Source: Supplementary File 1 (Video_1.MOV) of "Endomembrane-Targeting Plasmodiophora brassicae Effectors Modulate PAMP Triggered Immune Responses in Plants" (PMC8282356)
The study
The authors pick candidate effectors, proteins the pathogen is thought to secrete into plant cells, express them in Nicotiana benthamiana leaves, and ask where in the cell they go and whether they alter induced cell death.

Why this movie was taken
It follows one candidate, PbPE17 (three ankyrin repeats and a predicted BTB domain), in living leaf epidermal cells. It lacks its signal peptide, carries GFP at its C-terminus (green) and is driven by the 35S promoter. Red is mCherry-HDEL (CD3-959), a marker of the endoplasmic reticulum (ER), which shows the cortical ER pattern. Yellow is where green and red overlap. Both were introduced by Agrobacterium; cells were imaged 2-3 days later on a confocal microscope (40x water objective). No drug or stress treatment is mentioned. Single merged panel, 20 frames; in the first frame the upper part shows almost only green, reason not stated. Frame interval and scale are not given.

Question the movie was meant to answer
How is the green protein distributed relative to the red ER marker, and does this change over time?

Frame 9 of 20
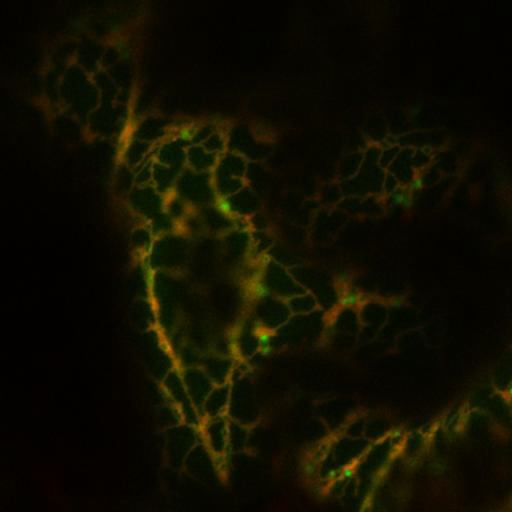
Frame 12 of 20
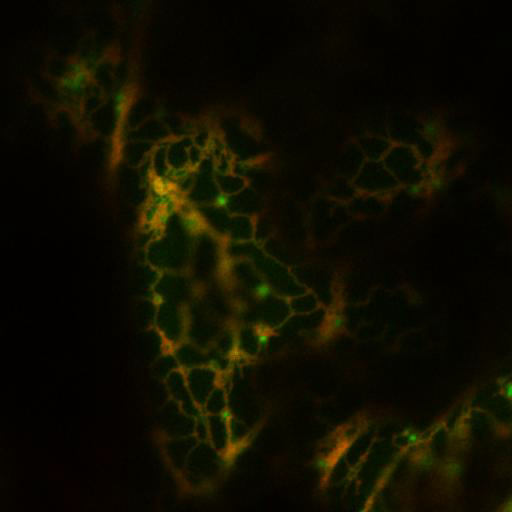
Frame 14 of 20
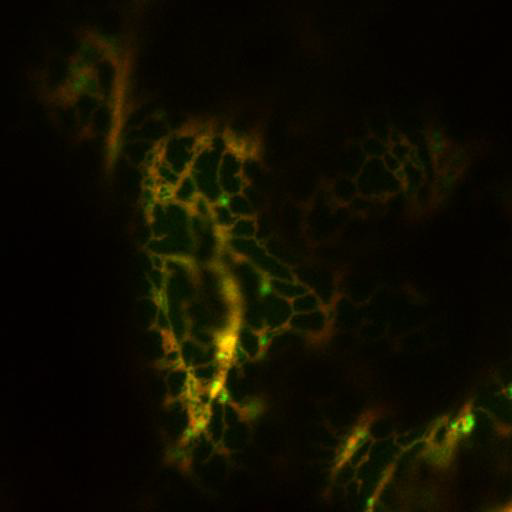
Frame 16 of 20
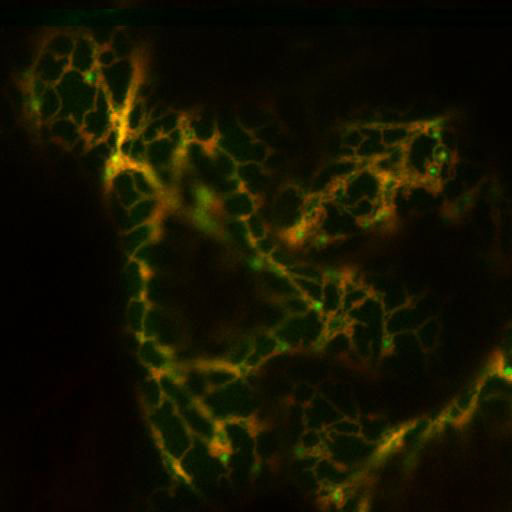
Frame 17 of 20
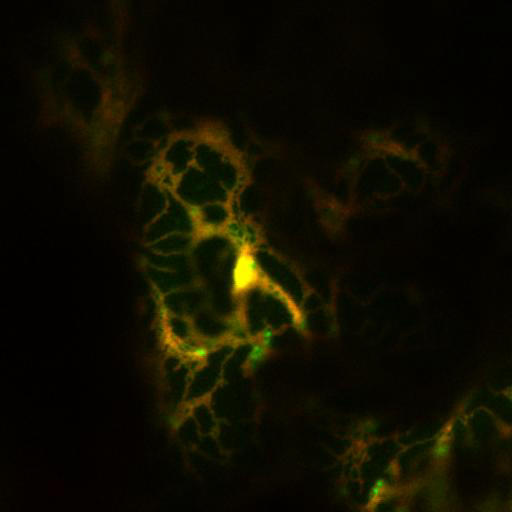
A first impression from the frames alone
A body stays put in a mesh opening with no clear ER tubule touching it. The body first appears beside a soft subcortical band in frame 9. The band moves off, and the body stays almost exactly in place. In frames 11-13 it sits in a mesh opening where no mCherry-HDEL tubule clearly reaches it, and marker-rich material is beside it only later, in frame 15. The notes favour tethering to ER tubules; this body is the weakest case for that and points to another anchor, such as the plasma membrane, stalled actin or a tubule outside the focal plane. Its profile is broader and softer than other bodies, so it may lie slightly above or below the network. The band could have delivered it, but delivery itself was not seen.

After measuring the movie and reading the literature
The "untethered" Golgi body has an ER tubule
One bright green, Golgi-like body that looked as if it hung still in an empty gap of the endoplasmic reticulum (ER) has a thin ER tubule leading to it in all three frames where none was reported, so the picture gives no reason to look for another anchor, although physical attachment was not tested.

Plant Golgi stacks are scattered and physically linked to the ER. The first reader picked one green body that stays still in frames 9-15 in an apparently empty ER mesh, and suggested that something other than the ER holds it. What could not be tested comes first: one focal plane cannot show contact, no plasma membrane or actin marker was present, and the other movie has no ER marker. Everything below concerns one body in one cell.

The body is real and holds its place: about 3 pixels over frames 9-14, then a step of about 6. The missing tubule is not real. In the merged picture it is dim beside a bright body; in the red channel raised four-fold a thin curved tubule leads from the junction on the right to the body in 3 of 3 frames said to lack it, and by eye in 6 of 6 frames 9-14. A matched test asked how bright the weakest point is on the best path leaving the body. In frames 11-13 the tubule direction gives 32-34 and all 21 control directions give 9-19; green agrees in 15 of 15. The comparison also holds in frames 10 and 14, but fails in frame 9, where the band is brighter, and in frame 15, where other ER lies alongside. The tubule's stub precedes the body, in frames 7-8.

Several results limit this. Green shows no ridge in frames 9-10. At the strictest threshold, red stops short of the body in frames 9, 10 and 14. The last few pixels are hidden by the body and codec checkerboard. In frames 11-12 this body does have the weakest ER signal of the four compared, so the reader's ranking was fair, and it is modestly broad, perhaps a little out of focus. Two automatic scores failed their controls.

Holding still needs no special anchor: two other bodies in the cell move about 3 and 6 pixels. Whether the band delivered the body cannot be told.

The paper's Figure 3 identifies such green concentrations on the cortical ER as Golgi stacks but does not discuss this body or its holding still. The nearest paper opened, PMC9585722, describes Golgi bodies on tubules, curved edges and in lacunae of leaf ER, and PMC5853478 shows ER following trapped stacks. Most likely this is an ordinary ER-associated stack (about 0.9). The attachment itself is inferred, and the claim of another anchor loses its evidence rather than being disproved.

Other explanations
1) Body off the ER, held by plasma membrane, ER-plasma membrane contact or actin. FOR: it holds still; none of these was labelled, so untested. AGAINST: its evidence, an absent tubule, is wrong in 3 of 3 frames; two other bodies in the cell hold about as well. About 0.05.
2) Body slightly above or below the tubule, overlapping only in projection. FOR: modest breadth; last few pixels unread. AGAINST: the tubule is sharp right up to the body and bends there. About 0.04; needs a z-stack.
3) Body light spilling into red, or codec artefact. FOR: blocks and checkerboard in red under the body. AGAINST: 21 of 21 control wedges at the same radii are darker in frames 11-13, and the ridge exists in frames 7-8. About 0.01.
4) The band delivered the body: frame 9 is compatible, but a focus change fits as well and the frame interval is unknown. Cannot tell.

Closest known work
Nearest, PMC9585722 (opened by passages): in tobacco leaf epidermal cells Golgi bodies are associated with ER tubules or curved cisternal edges, or sit in small lacunae of cisternae, with fine tubules between ER and Golgi. Same: a stack at an ER tubule. Differs: standard Golgi marker, higher resolution. PMC5853478 (opened by passages): ER followed 41 of 45 trapped control Golgi bodies, with connection lost in 3; Arabidopsis, by manipulation. PMC7322076 (opened by passages): Golgi stacks in ER-network cavities ringed by exit sites. PMC5100027 (search result only): ER-plasma membrane contact proteins, relevant to rival 1. Left as new: nothing that I can support.

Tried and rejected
All-direction relative path score: body 1.23-1.68, but on-tubule points (median 1.24-1.35) barely exceeded dark points (1.18-1.23), so it fails its positive control; in frame 12 the body (1.23) equals the dark median (1.22). Minimum-cost paths: paths to dark points scored as high, and the script stopped at frame 10. Unmatched mesh-point control, replaced by the wedges of a check. Best-of-all-bearings red for other bodies (15 of 15 body-frames at 35 or more, call 27C) has no random-point control, so not used as evidence that all bodies touch ER. Two tracks on the right were lost. Gaussian widths in frames 9-10 are contaminated by the band.

